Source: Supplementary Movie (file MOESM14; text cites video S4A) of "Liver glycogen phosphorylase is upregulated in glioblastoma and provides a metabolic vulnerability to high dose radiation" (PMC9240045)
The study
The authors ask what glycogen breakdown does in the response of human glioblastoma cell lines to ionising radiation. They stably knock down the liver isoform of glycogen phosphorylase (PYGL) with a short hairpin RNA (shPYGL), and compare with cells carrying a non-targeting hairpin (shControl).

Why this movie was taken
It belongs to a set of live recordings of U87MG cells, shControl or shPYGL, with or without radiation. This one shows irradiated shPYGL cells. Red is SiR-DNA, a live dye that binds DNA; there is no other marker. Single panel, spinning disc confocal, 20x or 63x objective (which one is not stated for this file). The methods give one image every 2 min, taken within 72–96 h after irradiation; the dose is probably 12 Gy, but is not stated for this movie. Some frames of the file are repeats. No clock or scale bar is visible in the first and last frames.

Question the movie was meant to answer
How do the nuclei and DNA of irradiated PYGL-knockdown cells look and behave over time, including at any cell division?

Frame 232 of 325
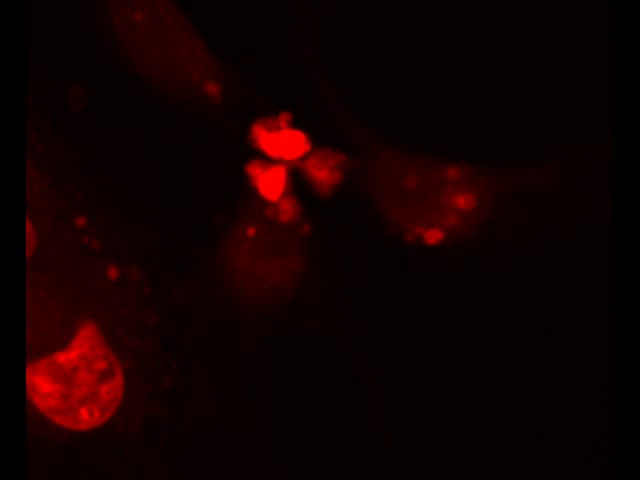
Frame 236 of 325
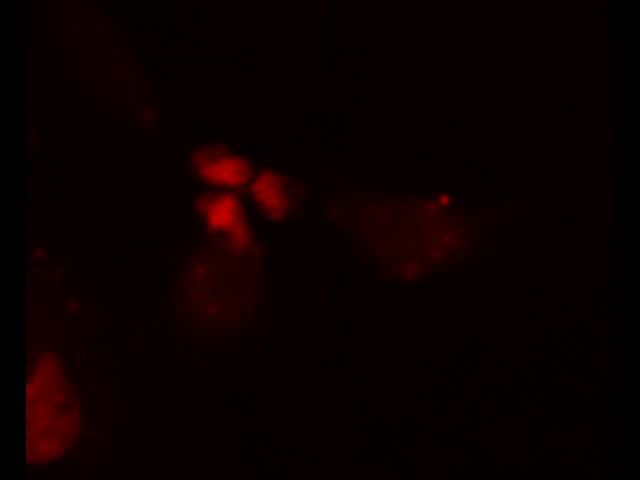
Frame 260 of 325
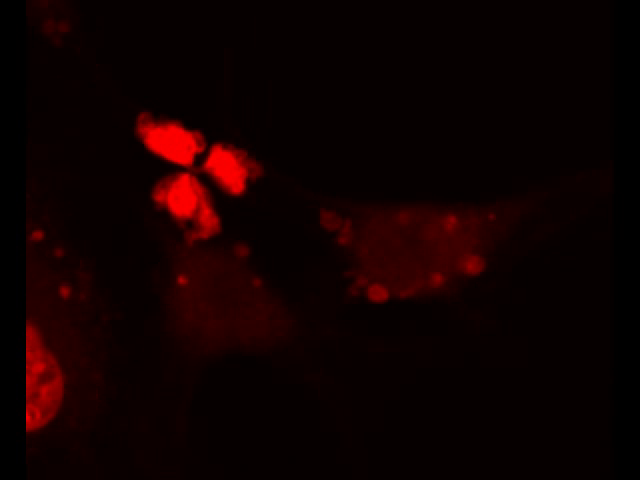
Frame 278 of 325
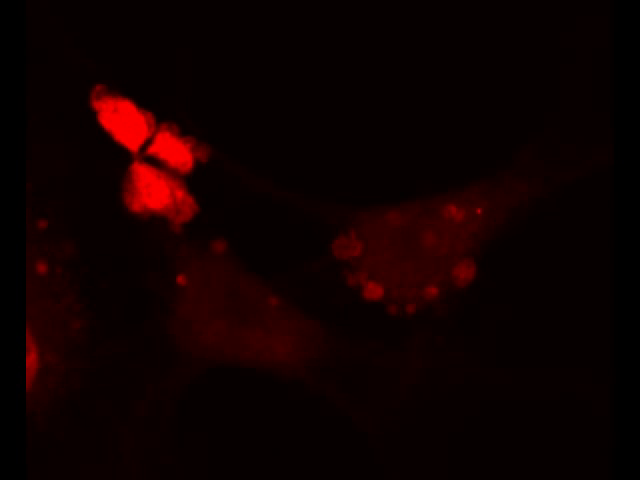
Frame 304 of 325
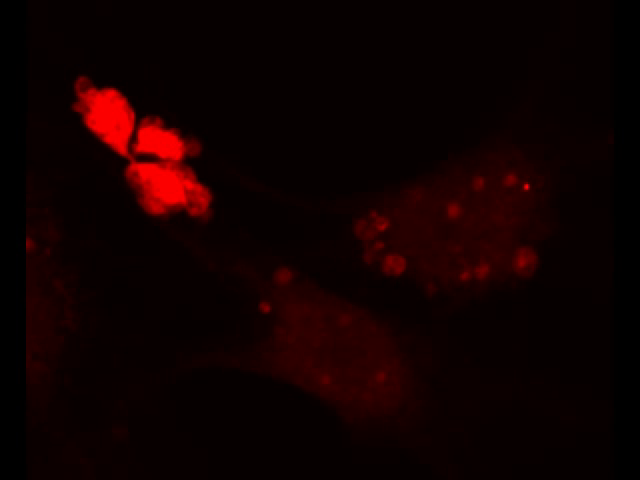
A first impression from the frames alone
The DNA masses pivot about one shared point as the daughters crawl, suggesting each daughter still pulls on a mass. Seen: the three wedge-shaped masses keep their points together. The lower mass first extends straight toward the lower daughter (236-241). As that daughter moves round toward the fragment-rich side, the mass swings the same way and the cleft to the right-hand mass closes to a slit (278-325). Faint cytoplasmic strands run from the masses toward the daughters. Inference: each mass may sit in the trailing neck of one daughter, with all three knotted at the apex, so the 'nucleus-free' daughters could be nucleated cells in a tug-of-war over joined chromatin. This offers a different reading from true anucleate cytoplasts, and a mechanical cause for the closing cleft that the notes describe without explaining. Rotation of a loose clump or stage drift is not excluded.

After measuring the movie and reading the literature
Joined nuclei left behind as daughters crawl apart
In one irradiated glioblastoma cell that divided three ways, the three DNA masses stayed clustered around one point while the cell bodies crawled off; one mass stayed linked to its cell body for a time and turned to line up with it, but a second turned away from its own, so a pull by the daughters is possible yet not shown.

What the claim most needs is missing or negative. No membrane label shows whether the necks are open, no neck was cut, the step-by-step pull test is not significant, and the right mass fails both the turning test and the link test. It is one cell.

An irradiated PYGL-knockdown glioblastoma cell divides three ways. Three cytoplasmic bodies leave while three wedge-shaped DNA masses stay, points together. The first reader proposed that each mass sits in one daughter's trailing neck and is pulled by it.

The clustering is real: points meet in 12 of 12 zoomed images, although the measured gap of the lower mass from the fitted apex grows to 18 px late on. The masses do not turn as a block. The cleft between lower and right masses closes from 118 to 60 degrees while the upper-lower opening grows from 102 to 213, which drift cannot do.

The lower mass swings 100 degrees and ends within 7 degrees of its daughter's bearing, after starting about 20 off. Both angles drift one way, however, and with the shared apex removed their steps agree only at r = 0.30. The right mass turns 42 degrees away from its daughter, ending 35 off. So 1 of 2 testable masses turned with its daughter. The reported 'extension' at 236-241 is one dim, blurred image.

Are the masses linked to the bodies? At cleavage each lies at the inner end of one body. The lower mass stays linked to its own daughter above every control direction in 9 of 14 images, including all eight up to frame 274, and ties controls in the other five. The right mass beats controls in only 2 of 14, and connects better to the lower daughter in 14 of 14. The upper link was seen by eye only. I hold that the lower body is probably a daughter with a displaced nucleus (65%); for all three I say 40%.

Cleft closure probably owes more to swelling and crowding: thresholded areas rise 1.6- to 2.5-fold (saturated), and the hinge bulges away from the daughters instead of being drawn straight.

It repeats in 0 of 4 other movies; a three-way division in irradiated control cells lacks a lasting hinge. Nothing here concerns PYGL.

The paper reports mitotic catastrophe only; Fig 3E shows a bridged three-pronged anaphase in the same condition. Crawling daughters stretching bridged chromatin are known for pairs. What is left is a possible three-way case, with the pull untested.

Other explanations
1. Swelling and passive clumping closes the cleft. For: areas rise 1.6-2.5 fold; R and L turn the same way; U-L opening passes 180 to 213, so the hinge bulges opposite to strings under tension. Against: L ends within 7 deg of its daughter; saturation inflates area. ~45% as main cause. 
2. True cytoplasts, strands being retraction fibres or cell edges. For: R link fails controls; the R strand looks like the concave edge of the right cell; other fibres run to nothing. Against: L link beats all controls to 274. ~35% for at least the right body. 
3. Coincident one-way trends rather than coupling: not excluded. 
4. Rigid rotation or stage drift: excluded for the angle changes between masses; a jump at 232-239 exists but does not alter them. 
5. No DNA tether at the apex, only adhesion or blur: not excluded; bottleneck brightness 61-97 against cytoplasm 33-41 in 250-274 is blur-limited.

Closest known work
Nearest: PMC7347108 (opened, passages): interphase daughters migrate and stretch a chromosome bridge to hundreds of microns; actomyosin and SUN1/2 break it. Same: crawling daughters pull joined chromatin. Differs: two daughters, thin bridge. Left as new here: a possible three-way version, in one cell, with the pull not demonstrated. 
PMC12528419 (opened): bridged nuclei elongated along the bridge, LINC-dependent tension. Two daughters, no angle tracking. 
PMC6721694 (opened): heat-induced multipolar divisions; cites X-irradiated HeLa daughters joined by chromatin bridges. No three-mass pivot in passages read. 
PMC3071733 (opened): tripolar daughters linked by midbodies, some fusing. No joined nuclei under pull in passages read. 
PMC12940321 (not opened, abstract): actin patches stabilise chromatin bridges. 
Searches: checks.

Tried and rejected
Shared-apex correlation as evidence of a pull: rejected, not significant apex-free. Lag analysis: no consistent lead, 14 steps. Link of each mass to its own daughter: held for L early, tied with controls in 5 later images, failed for R. Ridge peaks as specific strands: weakened, since similar peaks point to the neighbour cell. Drift correction from the neighbour: unusable after ~239. Images 298 and 322: mis-split. Apex brightness as proof of DNA tether: blur-limited. Integrated DNA: saturation. Minutes: not given, frame repeats.

